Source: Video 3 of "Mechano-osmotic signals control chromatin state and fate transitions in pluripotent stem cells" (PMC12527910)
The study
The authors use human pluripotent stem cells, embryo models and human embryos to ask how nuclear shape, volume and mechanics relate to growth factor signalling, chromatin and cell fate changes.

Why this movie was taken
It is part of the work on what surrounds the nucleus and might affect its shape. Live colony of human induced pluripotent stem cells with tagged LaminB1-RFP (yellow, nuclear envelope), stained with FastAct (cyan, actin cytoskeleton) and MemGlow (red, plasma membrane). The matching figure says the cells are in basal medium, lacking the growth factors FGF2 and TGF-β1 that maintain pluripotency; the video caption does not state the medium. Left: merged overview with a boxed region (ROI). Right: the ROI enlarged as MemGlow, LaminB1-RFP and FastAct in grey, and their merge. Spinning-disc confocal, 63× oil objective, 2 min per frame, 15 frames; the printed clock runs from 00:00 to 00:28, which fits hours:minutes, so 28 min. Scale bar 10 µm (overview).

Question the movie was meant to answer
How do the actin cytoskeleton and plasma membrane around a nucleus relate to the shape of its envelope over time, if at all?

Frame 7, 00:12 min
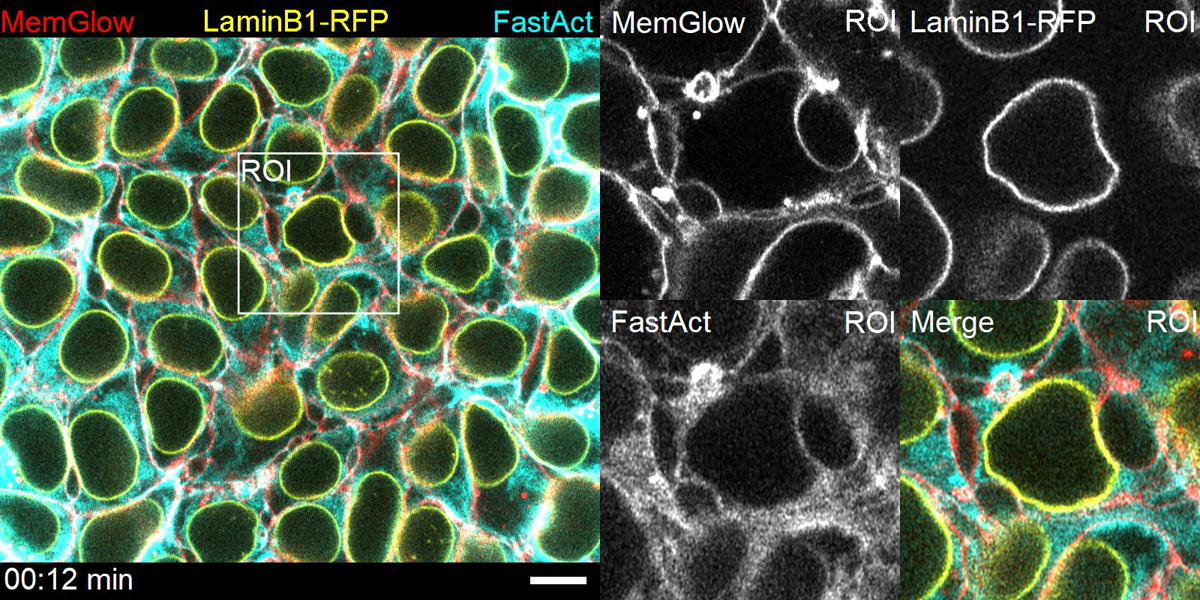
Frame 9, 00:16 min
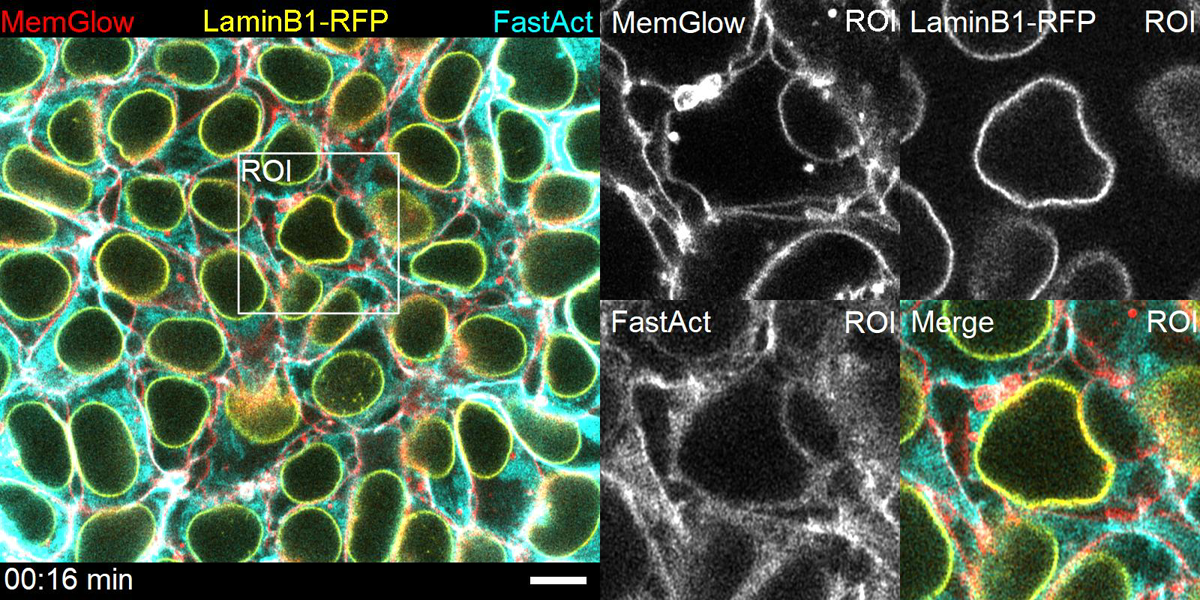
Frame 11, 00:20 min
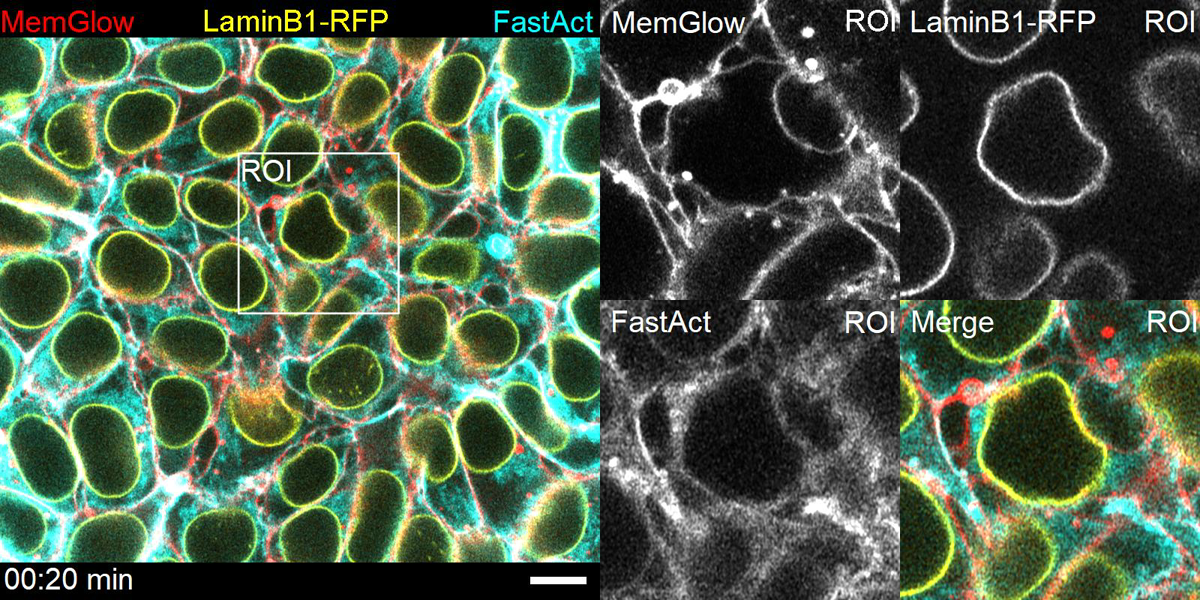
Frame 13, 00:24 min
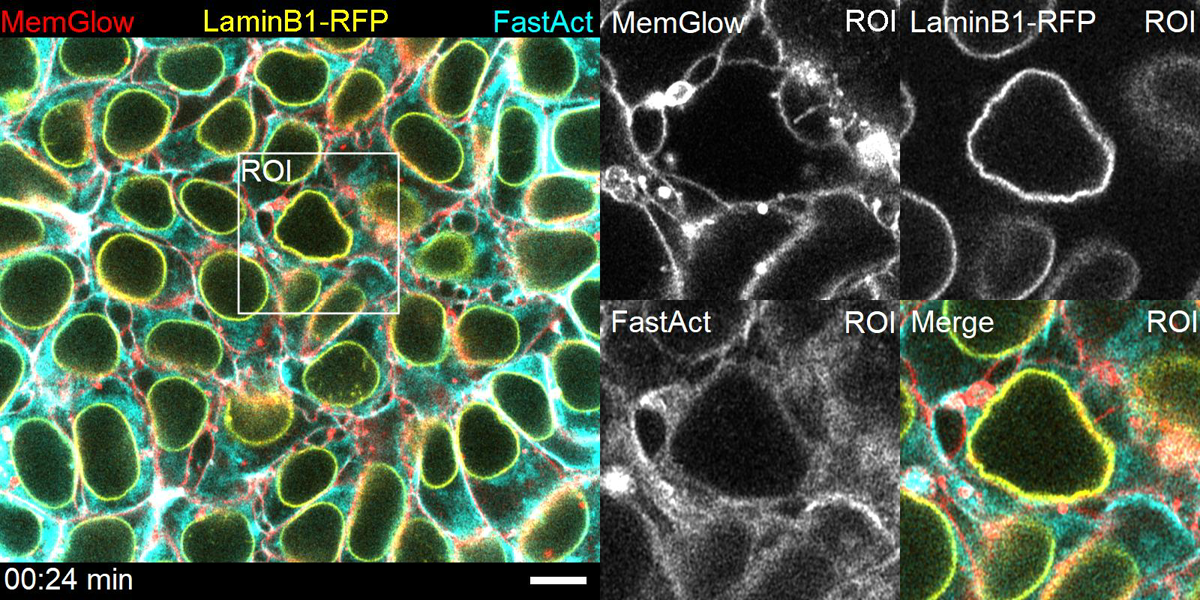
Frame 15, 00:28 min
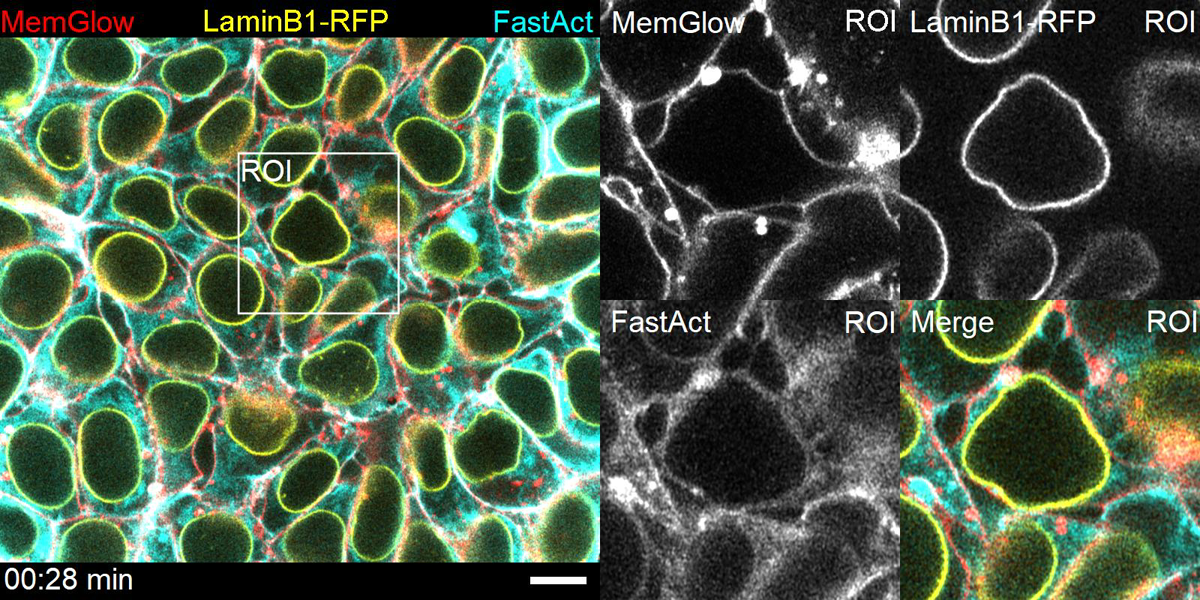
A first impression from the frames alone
One nucleus abruptly loses its sharp rim as a compact actin burst appears beside it. Seen: this nucleus has a crisp LaminB1 rim, with changing corners and kinks, until 00:18. At 00:20 it becomes a smaller, filled, fuzzy-edged profile and stays so to 00:28, while several neighbouring nuclei keep sharp rims. A bright, hollow-looking FastAct structure appears beside it at 00:20, persists more diffusely at 00:22, and a bright patch lies at its upper side by 00:28. An earlier FastAct patch touched another corner at 00:00 to 00:02. Inference: this looks more like a cell-specific vertical movement or tilt of the nucleus than a uniform focus change. Local actin assembly could push the nucleus, or both could follow a contraction or the start of extrusion. A cap of the nucleus entering the plane is the simplest reading of the filled profile. The coincidence in time is a single event and does not show cause.

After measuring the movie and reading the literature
Actin flares where two shrinking cavities were
In one stem cell, a nucleus seems to slip partly out of the imaging plane, and two bright actin flashes beside it sit where small membrane-bound compartments had just shrunk or crumpled, though a third compartment elsewhere crumpled without a flash.

First, the limits. There is no z-stack, no fluid or single-cell label, and I did not count every compartment closure or shuffle event times. Of three closures examined, two were followed by a strong actin burst, both in one cell; the third was not.

The nucleus two cells right of the box does lose its sharp LaminB1 rim between 00:18 and 00:20. Rim width rises from 5.5 to 10 px and interior signal increases, while the boxed nucleus stays crisp and field brightness is flat. The simplest reading, inferred, is that the optical plane now cuts nearer the nuclear cap. The section was shrinking before the burst, from 3349 px at frame 3 to 2254 px at frame 10, though in-plane reshaping could contribute. The left neighbour blurs earlier with no large compact burst detected beside it, and a burst touching the target at frames 1-2 did not blur it. So one nucleus blurred with a burst and one without: the coincidence gives little support to actin pushing the nucleus, but does not exclude it.

The flash has a context the first reader missed. A round membrane compartment beside the nucleus shrinks from about 4.0 um (frame 7) to 2.4 um (frame 10). At frame 11 a 4.4 um actin burst appears within a pixel of that spot, with the small membrane ring inside, which is the 'hollow' look. It fades within 2-4 min. A second compartment above the nucleus shrinks at frame 13, is crumpled at frame 14 and gives way to a burst at frame 15.

Evidence against: the large cavity indenting the boxed nucleus crumples at frames 13-15 without a comparable burst. Rim actin on the first compartment does not rise steadily (141, 175, 145, 145, 251), and actin there was already raised at frames 1-4. The compartments could also be leaving the plane with their moving cell. Place and order are seen; cause, the cell making the actin and the nature of the compartments are untested.

The paper reports microlumen-like cavities and blebs that deform nuclei and cites this video; Fig. 2c gives snapshots and line scans. I found no actin bursts at closure in the passages and figures examined. Other movies opened lack actin. Actin on inward blebs and contracting coats on vesicles are known, so only the setting would be new. Fast z-stacks with a fluid dye, mosaic actin labelling and myosin-II or Arp2/3 inhibition would decide.

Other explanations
Local actin assembly pushes the nucleus vertically: about 10%. For: same 2-min frame at f11. Against: section shrinks from f3; the f11 burst does not touch the nucleus; the f1-2 burst touched it without blur; the f15 burst touches it while its rim partly re-sharpens; the left neighbour blurs without a large burst. None of this excludes it.
Contraction or early extrusion of the whole cell drives nuclear shift, compartment loss and bursts together: about 25%. For: all 3 largest compact, red-poor bursts picked by the shape-filtered detector are at this cell. Against: it does not visibly leave by f15. Not testable without z.
The compartments only moved out of plane and the bursts came by chance: about 20%. For: the same cell's nucleus appears to change plane. Against: the membrane ring stays inside the f11 burst and crumpled membrane is seen at f14.
Phagocytosis of a neighbour's bleb or debris, or macropinosome closure (a version of explanation 2): about 25%. A small membrane object lies inside the right compartment at f5-6. Not separable with these dyes.
FastAct debris or dye aggregate: about 7%. Against: a membrane ring inside it, and it spreads and fades in 2-4 min.
Global focus drift: under 3%. Nuclear envelope breakdown or rupture: about 3%; partial re-sharpening at f15.
Rivals overlap, so these do not sum to one.

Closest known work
Nearest opened: PMC9944300, a model of inverse blebs and giant vacuoles in endothelium. It cites inverse blebbing in angiogenesis, with F-actin polymerising on a fluid-filled invagination, and models collapse over about 4-6 min. Same: inward membrane compartment, actin, shrinkage over minutes. Differs: pressure-driven endothelium, no pluripotent cells. What is left as new: only the setting, compartments beside the nucleus in a human stem-cell colony, 2 events in one cell.
PMC4359923 (opened): actin coats contract on fused lamellar bodies in alveolar cells. Same: actin on a shrinking membrane compartment. Differs: secretory granules.
PMC4632591 (abstract opening only): cortex re-forms inside a retracting bleb; same if these are a neighbour's blebs.
PMC8593688 (abstract opening only): actin shell round invaginations of a receiving cell, induced by a bacterium.
PMC10656516, PMC8445475 (abstract openings only): hydraulic microlumens and cavity coarsening, no actin burst in the part shown.
I recall work on inverse blebs in mouse blastocysts; the searches did not return it, so it is an untested lead that could remove the remaining novelty.

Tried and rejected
Global focus or brightness change (flat over f10-15).
Burst-to-blur coupling across nuclei: 24 auto-tracked, but several tracks failed (for example (36,288), and (68,187) whose contour collapsed), so I claim only the target and its left neighbour. No shuffled-time test was run.
First compartment area tool, a threshold flood, leaked and was discarded; replaced by a rim fit overlaid on images. Right-compartment fits at f5-6 are less certain.
A loose actin-spot detector returned about 100 patches, mostly at junctions. The stricter one also hits bright actin areas towards the field edges in every frame; away from those it finds only the bursts round this cell. I did not count all compartments that closed or persisted in the field.
Other movies opened lack an actin channel.

